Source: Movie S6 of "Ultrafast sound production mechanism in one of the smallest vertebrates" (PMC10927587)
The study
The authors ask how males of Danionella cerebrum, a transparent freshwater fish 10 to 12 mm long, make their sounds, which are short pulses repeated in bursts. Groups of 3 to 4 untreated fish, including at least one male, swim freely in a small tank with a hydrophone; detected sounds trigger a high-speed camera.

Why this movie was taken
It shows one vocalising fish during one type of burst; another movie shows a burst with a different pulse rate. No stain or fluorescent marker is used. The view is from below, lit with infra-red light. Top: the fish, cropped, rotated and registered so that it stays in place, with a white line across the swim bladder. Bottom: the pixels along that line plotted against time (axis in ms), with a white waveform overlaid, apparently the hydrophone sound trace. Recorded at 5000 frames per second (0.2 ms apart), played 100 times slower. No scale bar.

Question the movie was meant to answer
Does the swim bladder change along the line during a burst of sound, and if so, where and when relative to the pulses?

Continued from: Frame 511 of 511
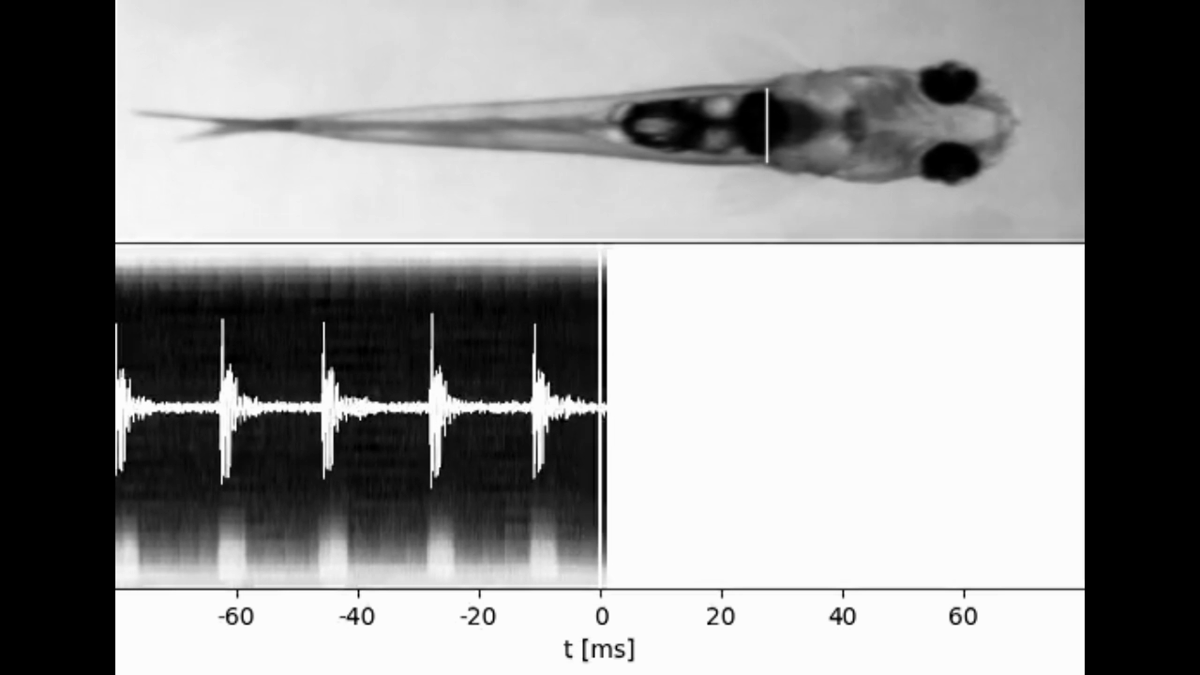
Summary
The male appears to sound his gas-filled swim bladder by repeatedly pressing in one side of its front part. About 160 ms are recorded. From the start, he produced nine pulses at roughly 10, 27, 45, 61, 79, 97, 114, 131 and 148 ms. The mean interval was 17.3 ms, or about 58 Hz. At each pulse the same wall dented within about a millisecond, by about 6 to 8% of the bladder's width, stayed in for 4 to 5 ms, then sprang back and rested for 12 to 13 ms. The flank just outside that wall drew in with it by about 1% of body width. The opposite wall made no movement in step with the pulses, and the tail and the rest of the trunk did not bend with them, so swimming did not drive the dents.

The fish is known from anatomical work to have a drumming muscle, an enlarged fifth rib and a drumming cartilage (PMC8460714). The simplest reading is that one side's muscle contracts once per cycle and drives its cartilage into the bladder, perhaps after storing tension. None of these parts is resolved here. The rhythm and loudness did not decline, and the recording stops before a tenth pulse would be due.

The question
Yes: the bladder changes along the line at every pulse, on one side only. The dent starts about 0.8 ms before the sharp sound peak and ends nearly 4 ms after it. The sound's first deflection comes about 0.3 ms before that peak, when most of the visible inward travel is over. The movie answers clearly on side and on pulse-by-pulse coupling: in the companion movie of a burst announced as 120 Hz, the same kind of plot shows opposite walls denting in turn, so a second dent here would not have been hidden. Frame 311 shows all nine dents and pulses together, while frames 427 and 511 show the last ones with the wall at rest afterwards. It answers partly on exact timing, because the lead is only a few camera frames and depends on how sound and images were synchronised. The dent appears as brightening at a blurred edge, so its depth is approximate. The view from below cannot show vertical movement, or what pushes the wall.

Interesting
1. The wall returns as fast as it goes in, each taking about 0.6 ms, but the return makes no second pulse of similar size. A gentler withdrawal overall therefore does not explain the silence. The sharp acceleration that radiates sound may occur only on the way in, within a time too short for these images. I am fairly sure of the pattern but not its cause. Faster, magnified imaging of the wall and cartilage would measure both movements.

2. The fourth pulse's first peak is 15 to 20% lower than its neighbours', although its dent is among the deepest and the rhythm holds. Across the nine pulses, dent depth does not predict loudness. Strike speed may, since the fourth dent formed among the slowest, but the link is weak and pulse timing seems to be set separately. Confidence is low from nine pulses. Many bursts, with finely sampled sound and wall speed, would test this.

3. The opposite wall barely moves while its partner is pushed in, and neither it nor the rear chamber shows a clear matching bulge. The gas may be compressed, or the bladder may bulge up or down, out of sight. The stillness is moderately certain in this view, but its meaning is a guess. A side view would show whether volume falls or shape shifts.

4. In the last 2 to 3 ms before each dent, tissue just ahead of the dented wall darkens slightly and the flank at the same level on the other side draws in a little, while the dented wall itself stays nearly at rest. The change is tiny but has the same sign before all nine strikes. It fits a muscle tensing before release, though a slight body twist or a weak contraction of the second muscle could also cause it. Recording from both muscles would decide.

